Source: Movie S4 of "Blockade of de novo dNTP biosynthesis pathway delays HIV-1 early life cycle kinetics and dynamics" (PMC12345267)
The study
The authors use inhibitors of ribonucleotide reductase (RNR), the key enzyme of de novo dNTP synthesis, to test how dNTP supply affects HIV-1 reverse transcription and capsid uncoating in cultured cells.

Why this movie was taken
It is a live capsid integrity assay with dNTP add-back. CHOpgsA-745 (hamster) cells were infected with VSV-G pseudotyped, dual-labelled HIV-1 in 1,000 µM hydroxyurea (HU, an RNR inhibitor). After about 2 h of imaging, unlabelled dNTPs (2.5 µM each) were delivered with a transporter molecule, with HU kept on. iGFP (green) is a fluid-phase marker inside the virion and its core; its level on a particle reports whether they still hold their contents. mRuby3-Integrase (red) marks the viral complex. Blue is presumably the NucSpot650 nuclear dye. Layout: large merge at right, small iGFP and mRuby3-IN panels at lower left, plot of one particle's mean intensities against minutes at upper left. Widefield z-projections, every 3 min for the first 2 h; imaging paused during delivery, then resumed; later intervals not stated. Plot axis runs from 0 to beyond 545 min, with breaks. Scale bars 5 µm.

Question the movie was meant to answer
What happens to the green and red signals of an individual viral particle in HU-treated cells before and after dNTPs are supplied?

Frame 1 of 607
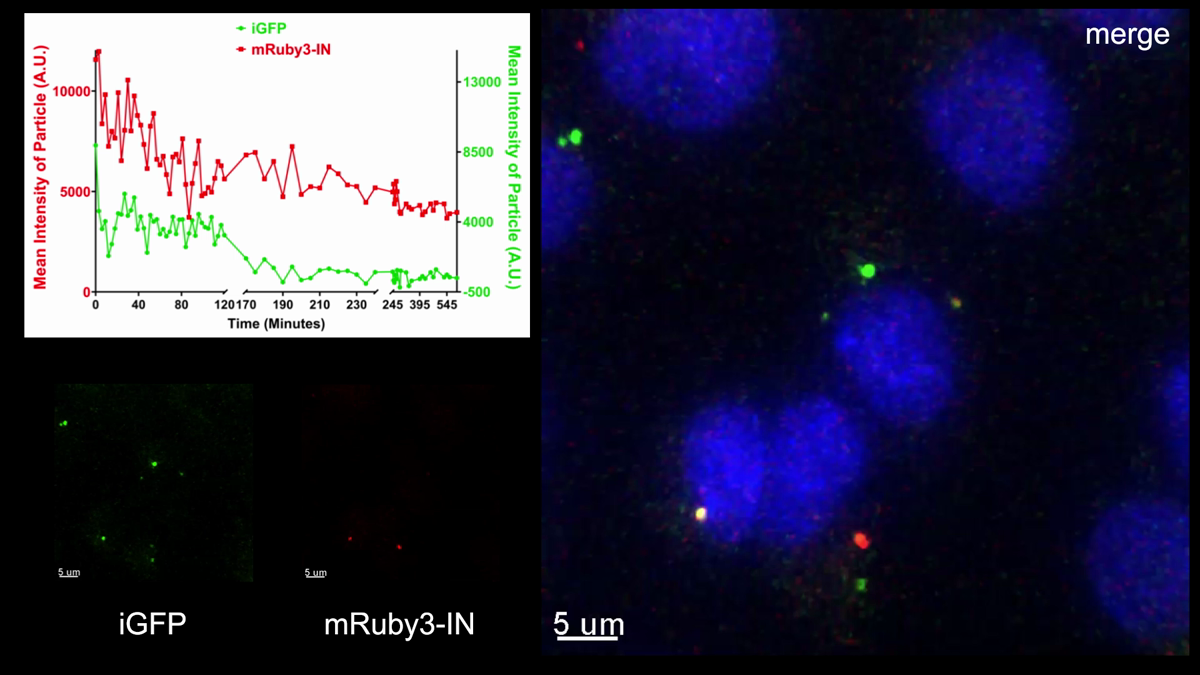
Each HIV-1 core is a capsid shell around two RNA genomes, reverse transcriptase and integrase. In other work, dNTPs enter through pores in the capsid lattice to feed reverse transcription, and the growing DNA is thought to help break the shell open. Hydroxyurea blocks RNR and should shrink the hamster cells' dNTP pools, slowing synthesis. Adding dNTPs under continued block asks whether supply alone lets cores lose integrity.

iGFP should fall in two steps: VSV-G-driven fusion, normally from endosomes, frees the fluid between envelope and core, then capsid breach frees the trapped remainder. mRuby3-IN should persist, marking the complex.

Now, scattered particles lie among several intact nuclei. One at the edge of the paired nuclei carries strong iGFP and mRuby3-IN, so it still holds fluid contents; from the image alone, it could be an unfused virion or a fused particle with a closed core. A nearby particle shows mainly mRuby3-IN, having lost iGFP or never packaged much; several show only iGFP, probably poorly IN-labelled. Projection cannot place any inside a nucleus.

The plot, already complete, previews one particle: an early iGFP drop consistent with fusion, a plateau under hydroxyurea, then near-baseline values after the delivery gap. mRuby3-IN declines more gradually, perhaps partly by bleaching.

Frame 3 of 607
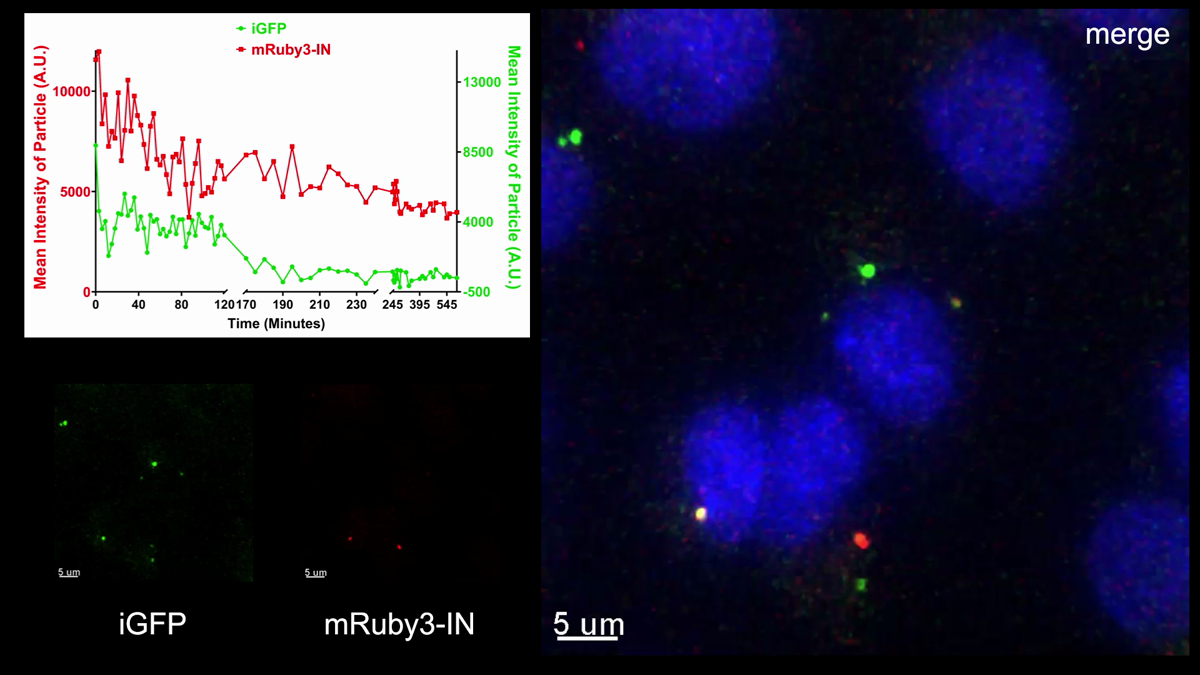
The virus particles and their host cells show no detectable change here. The particle at the edge of the paired nuclei still carries iGFP and mRuby3-IN together, its mRuby3-IN-dominated neighbour is unchanged, and the nuclei keep their shape and position. Because even the background grain looks the same, this is probably one time point held over several movie frames, so it says nothing about how stable the cores are under hydroxyurea.

One refinement to my reading of the plot: the tracked particle's second iGFP loss straddles the unimaged delivery period. iGFP is already lower when recording resumes at about 170 min, and it reaches near-baseline values by about 190 min. The plot therefore cannot show exactly when the loss began or whether it was one abrupt release. mRuby3-IN is not lower across the same gap, which argues against simple loss of the particle or a general focus drop.

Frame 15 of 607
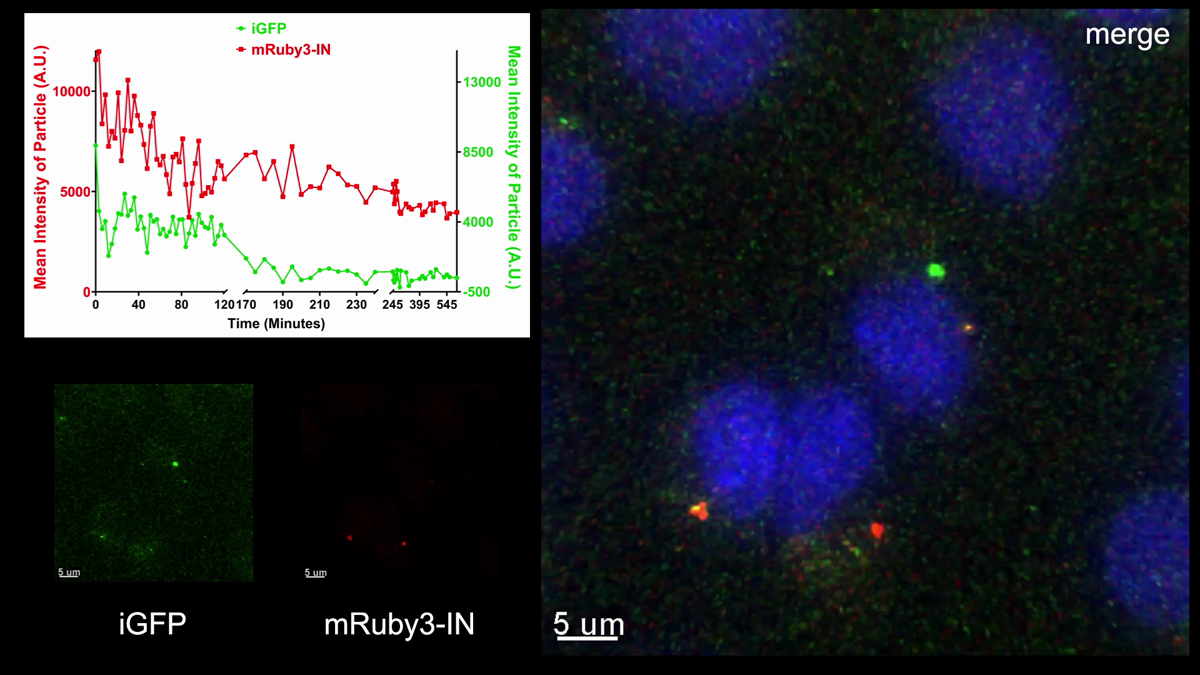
The particle at the edge of the paired nuclei has lost much of its iGFP but kept mRuby3-IN, as expected if VSV-G fused its envelope with a cell membrane and released the fluid outside the core. The fainter iGFP that remains would then be the fraction sealed inside the capsid. A neighbouring iGFP-bright particle by the upper nucleus stays bright, which argues against general bleaching or a focus drop.

This is the second time point, 3 min in, where the plot takes iGFP from about 9000 to below 5000 while mRuby3-IN stays near 12,000. The tracked particle is therefore probably the plotted one, and the selective iGFP loss fits fusion better than loss of the whole particle. The complex now looks lobed, with iGFP about 1 µm to one side; this may be two adjacent particles or movement between exposures.

All the nuclei shift by about 1–2 µm in roughly the same direction, so much of that is probably field drift, not cell migration. The iGFP-bright particle moves more than 5 µm in the same 3 min, too far to have been carried by its nucleus; transport of an unfused virion inside an endosome would explain it.

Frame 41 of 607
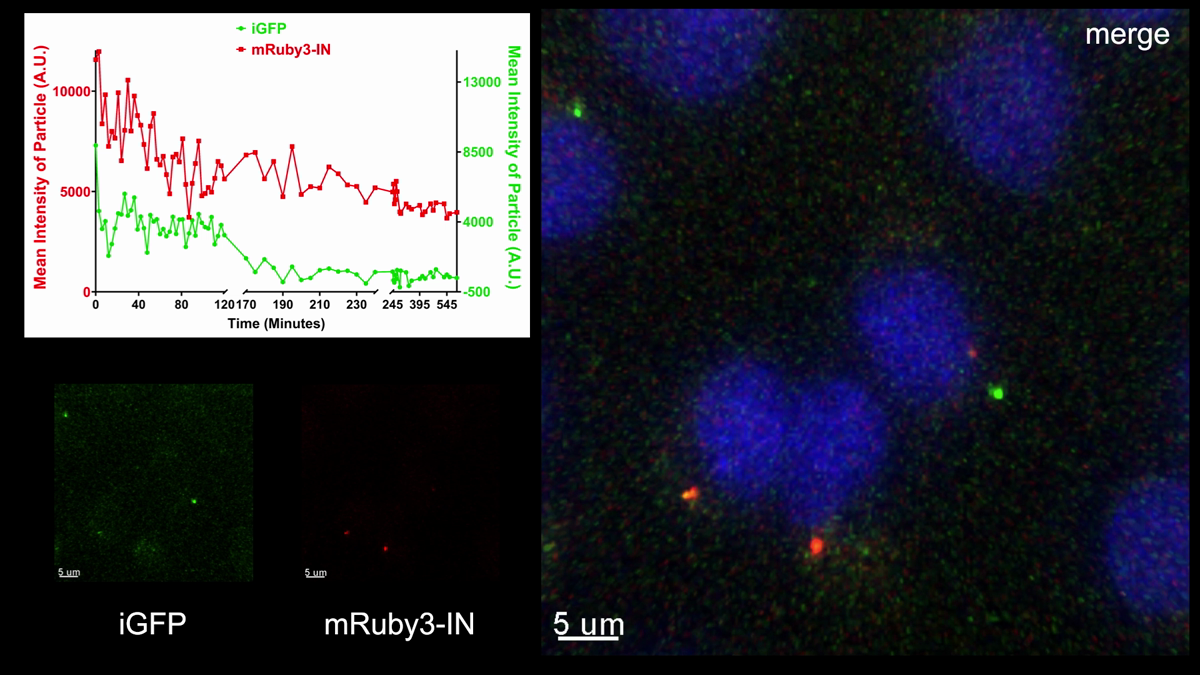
The virus is being carried around inside or on the cells, while the core at the edge of the paired nuclei shows no clear second release. It still has both a reduced iGFP remainder and mRuby3-IN, as expected for a fused particle with a sealed capsid. Its lobed outline becomes compact and then elongated, so the lobes may be separate particles or motion between exposures.

The iGFP-bright particle travels in two steps around the upper nucleus, about 4–5 then 7–8 µm, ending beyond its far side, while that nucleus barely moves. Each step spans one 3-min interval, so it averages about 1.5 and then 2.5 µm/min, compatible with an unfused virion in an endosome hauled along microtubules, though surface drift would look similar. The mRuby3-IN-dominated particle shifts about 5 µm and ends beneath the paired nuclei.

A small particle beside the upper nucleus looks weaker in iGFP than in mRuby3-IN by the end, but both signals are close to background, so this need not be fusion.

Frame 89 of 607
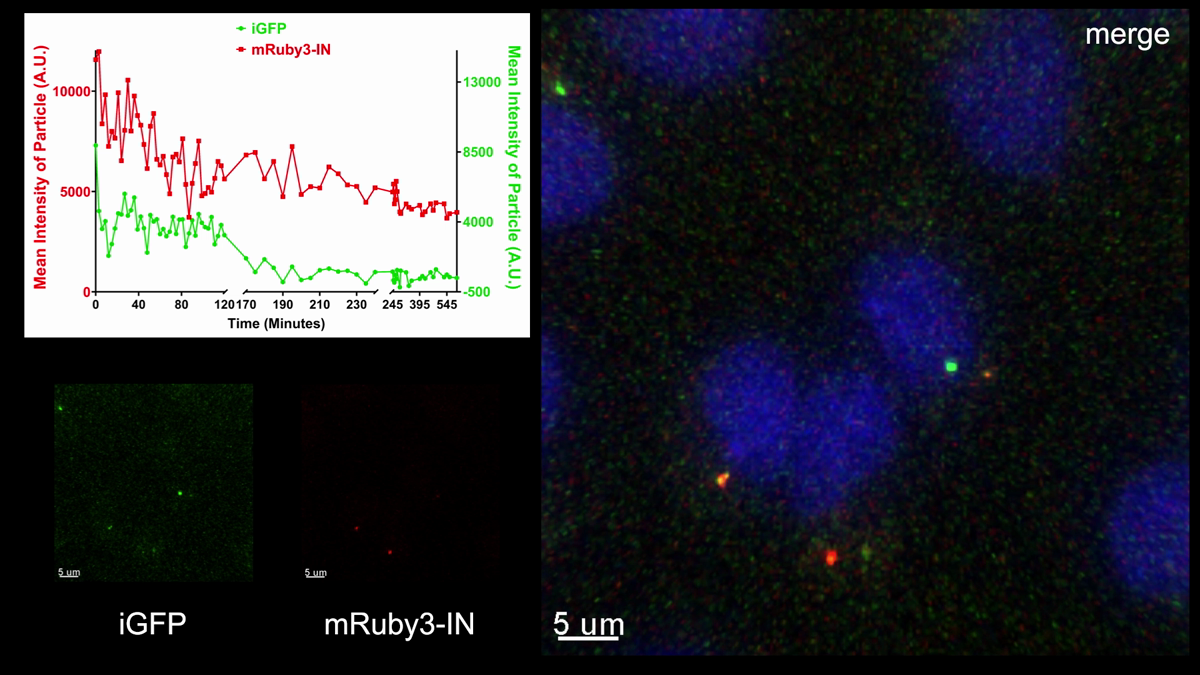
Under hydroxyurea, the fused core by the paired nuclei still appears sealed. Over these 12 min (9 to 21 min) its iGFP nearly disappears at 12 min while mRuby3-IN persists, then returns. The plot shows the same dip to about 2000 and recovery to about 4000. Fluid lost through a breached capsid should not come back, so focus, movement between exposures or local pH is a likelier cause. Acid quenching in an endosome, relieved on reaching the neutral cytosol, would also look like this; if so, fusion came nearer this recovery than the first iGFP drop. The core also moves about 3 µm to the nuclear border, mostly within one 3-min step, perhaps by transport toward the nucleus, though one short run cannot establish that.

The small particle beside the upper nucleus shows iGFP again, so it has not lost its contents.

The iGFP-bright particle lingers at that nucleus, then moves about 4–5 µm to overlap its edge. Its strong iGFP still suits an unfused virion in a moving endosome, probably above or below the nucleus. The mRuby3-IN-dominated complex briefly appears doubled as it shifts away from the paired nuclei, probably from motion.

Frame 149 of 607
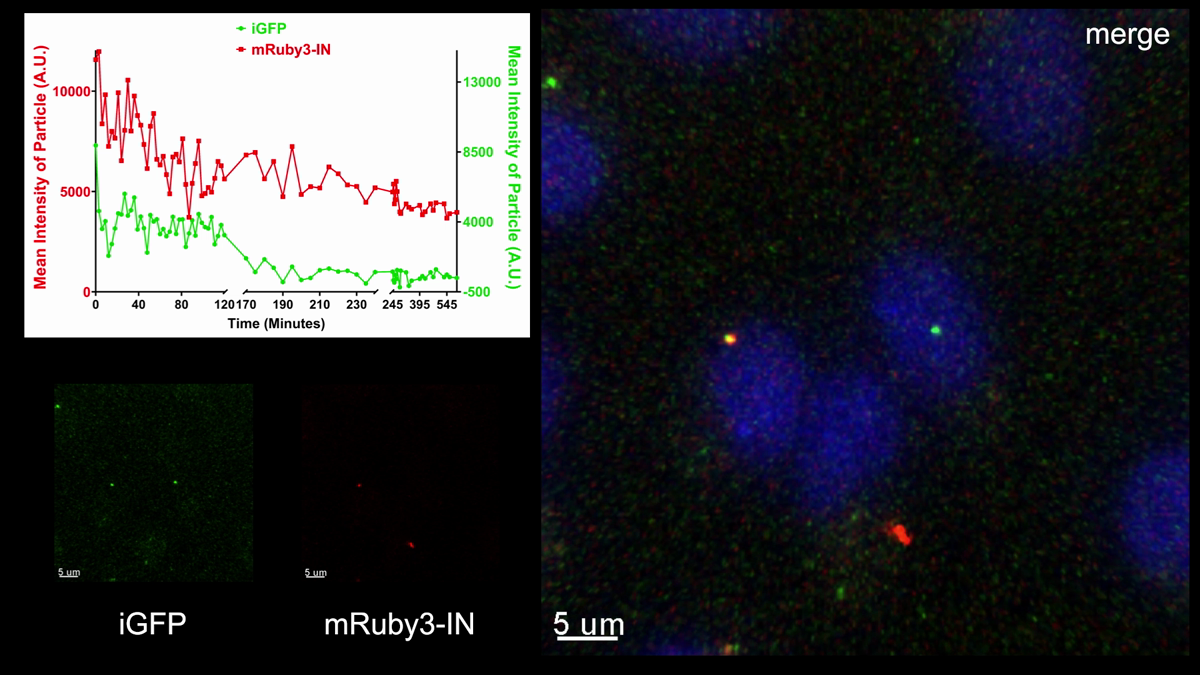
Under hydroxyurea, the fused core is moving along the nuclear border without a visible second release of its contents. In 15 min (21 to 36 min) it travels about 10 µm relative to its nucleus, mostly in one direction, from one end to the other. iGFP stays together with mRuby3-IN throughout and ends brighter than it began, as in the plot, which rises above 5000. The average, about 0.7 µm/min, probably hides shorter runs and pauses along perinuclear microtubules. A brighter chromatin patch in that nucleus keeps its position, so nuclear rotation carrying a docked core is unlikely. The core may also have moved over or under the nuclear edge, since a projection cannot show docking or entry.

The iGFP-bright particle first moves away from the upper nucleus, then returns to overlap its interior. This back-and-forth suits an unfused virion in an endosome better than nuclear import. The mRuby3-IN-dominated complex also wanders and ends elongated, perhaps from motion. The faint particle beside the upper nucleus fades in both signals, so focus or departure is likelier than uncoating.

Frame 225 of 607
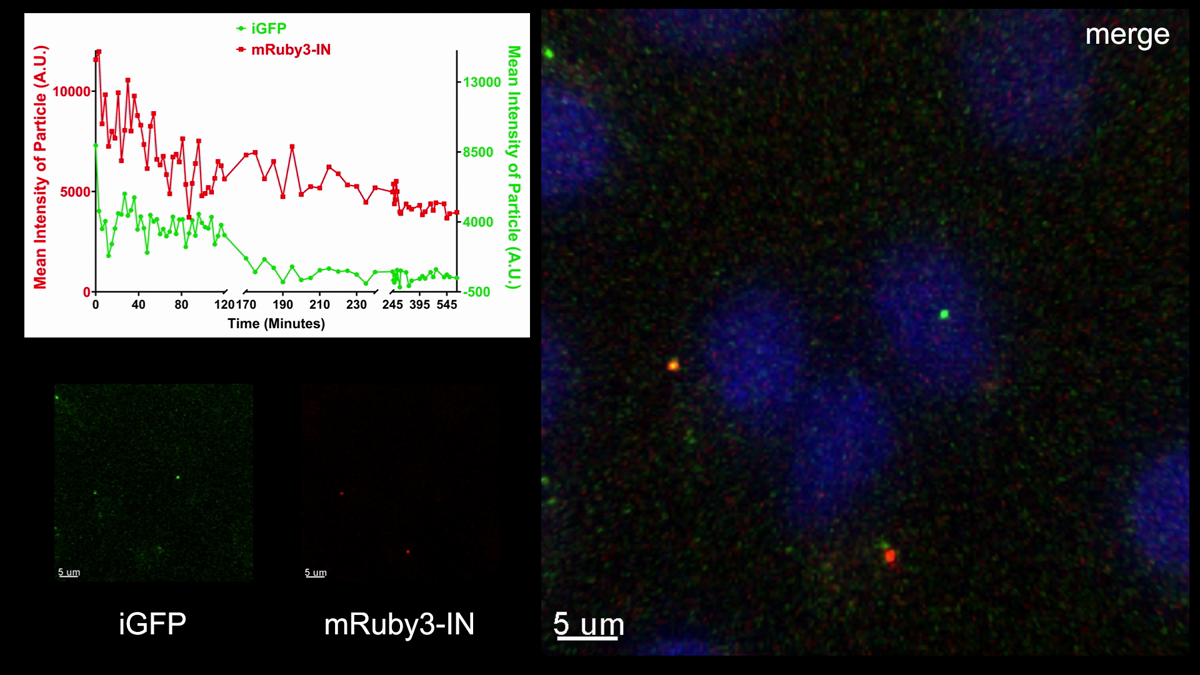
Under hydroxyurea, the fused core leaves the nuclear border without a clear second release. It moves about 5 µm into the surrounding area, mostly within one 3-min step, then nearly stalls. Its nucleus shifts only about 2–3 µm over the whole 18 min (36 to 54 min) and in a different direction, so nuclear motion cannot have carried the core off. Its perinuclear run therefore did not lead to stable docking; bidirectional motor transport, with dynein and kinesin pulling in turn, is a likely cause.

iGFP stays with mRuby3-IN, but its strength fluctuates. It is weaker and off to the sides as the core moves away, recovers, and is weak again at about 48 min, where the plot dips to about 2000 before returning to about 4000. That recovery suits a sealed capsid imaged with noise and motion better than a breach.

The iGFP-bright particle, mobile before, now shifts only about 1–2 µm, roughly with the upper nucleus beneath or around it. A parked perinuclear endosome would explain this, though depth is unresolved. The mRuby3-IN-dominated complex jumps about 5 µm, partly returns and ends more compact, so its earlier elongation was probably motion.

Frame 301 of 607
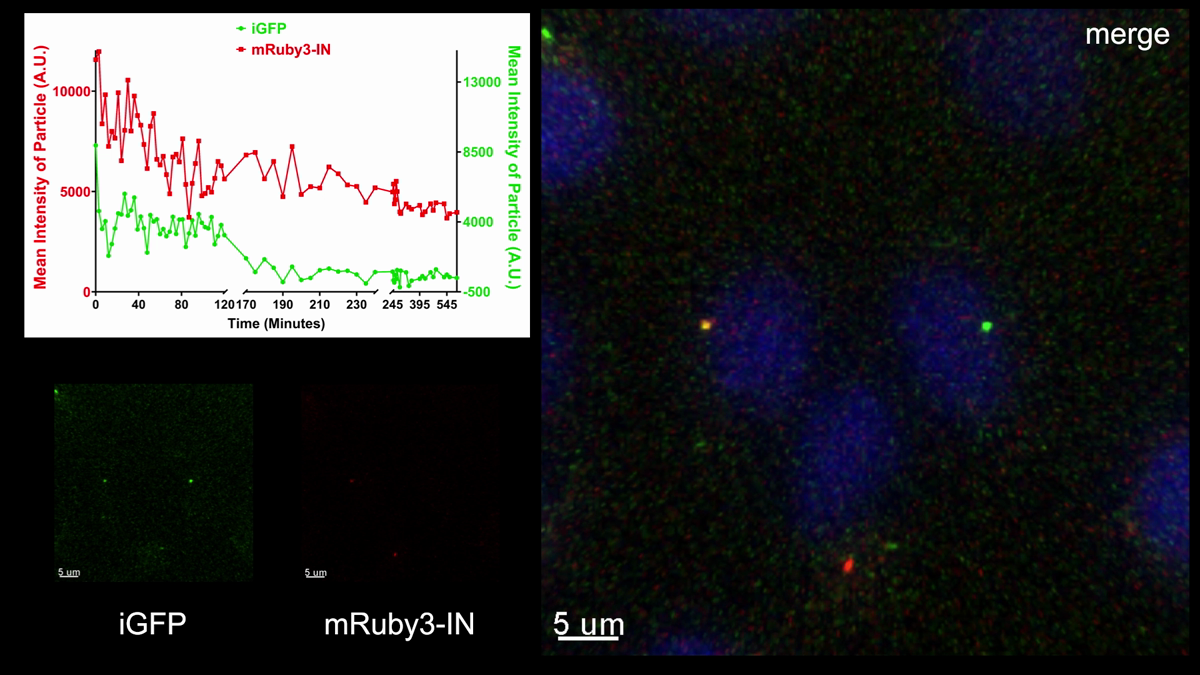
The fused core returns to the border of the same nucleus with its contents apparently still sealed in. It first drifts about 2 µm along the side of the cell, lingers, then moves about 4–5 µm back in a late 3-min step much larger than its nucleus's own shift. This return supports bidirectional motor transport and shows that leaving the border was reversible; contact in projection does not establish docking.

iGFP dips relative to mRuby3-IN midway and is clear again at the end, so slow leakage is unlikely. This interval runs from 54 to 72 min, still well inside the two hours under hydroxyurea alone, and the plot's iGFP stays at about 3000–4000 throughout.

The iGFP-bright particle partly follows the shifting upper nucleus but also moves toward its far edge, keeping its signal, as an unfused virion in an endosome would. The mRuby3-IN-dominated complex jumps about 5 µm early, then lingers below the lower nucleus.

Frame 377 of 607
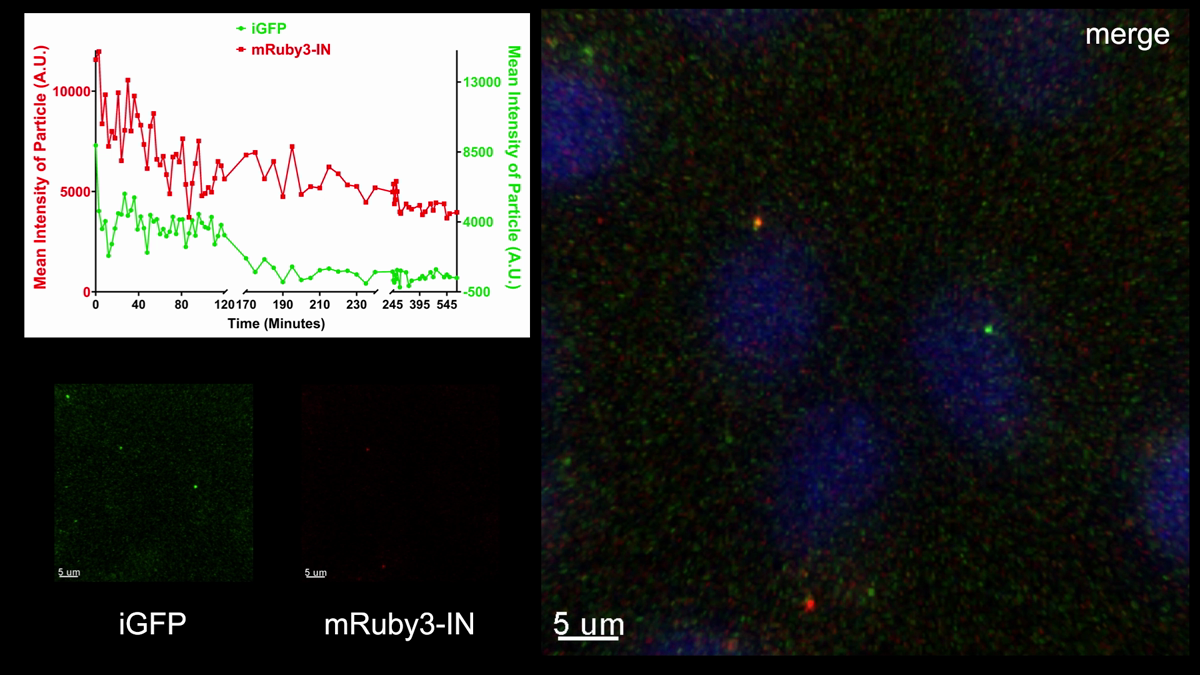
The fused core slides around its nucleus and appears to keep at least part of its trapped contents. It covers about 10 µm in a few slowing steps, from the side of the nucleus to just beyond its far end, then nearly stalls while the nucleus shifts about 3 µm in the same direction and closes the gap. The core moves first and much farther, so nuclear motion cannot explain the trip; microtubule transport probably can.

The two signals waver separately over these 21 min (72 to 93 min). iGFP is weakest at about 84 min with mRuby3-IN still clear; at about 87 min mRuby3-IN falls to its lowest point on the plot while iGFP holds. Both recover, so focus or exposure is a likelier cause than a breach or loss of integrase. At the end iGFP is somewhat weaker but detectable, and the probable unfused virion over the upper nucleus dims too, which again points to imaging.

This is still hydroxyurea alone. A core that keeps its fluid for this long is what stalled reverse transcription would predict. The mRuby3-IN-dominated complex drifts about 4–5 µm, mostly away from the lower nucleus.

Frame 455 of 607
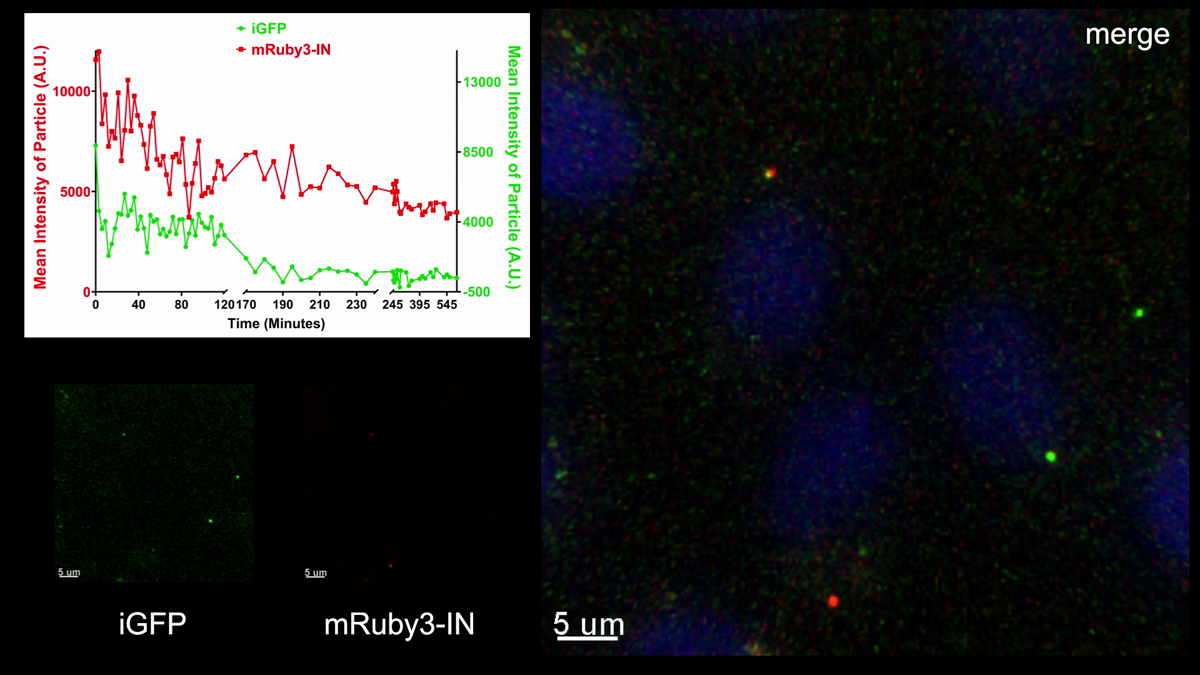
The fused core moves away from its nucleus, apparently still holding its trapped contents. It sits nearly still beyond the nuclear end, then travels about 4–5 µm outward in two late steps and stalls again, all between 93 and 111 min. Its nucleus follows about 2–3 µm in the same direction, so the gap still widens and active transport remains the likely cause. iGFP recovers early in the interval and stays detectable, ending partly offset from mRuby3-IN. The plot also stays on its plateau apart from one lower value near 111 min, so no second release is evident under hydroxyurea.

The probable unfused virion creeps across the upper nucleus, then moves about 6 µm late to its far tip. Its iGFP has recovered, so the earlier dimming was not lasting loss. That run suits motor-driven endosome transport. Another iGFP-only particle appears late some distance beyond that nucleus, perhaps carried in from another depth or outside the cell; with no visible mRuby3-IN, it cannot report core integrity. The mRuby3-IN-dominated complex shifts only about 2 µm and persists.

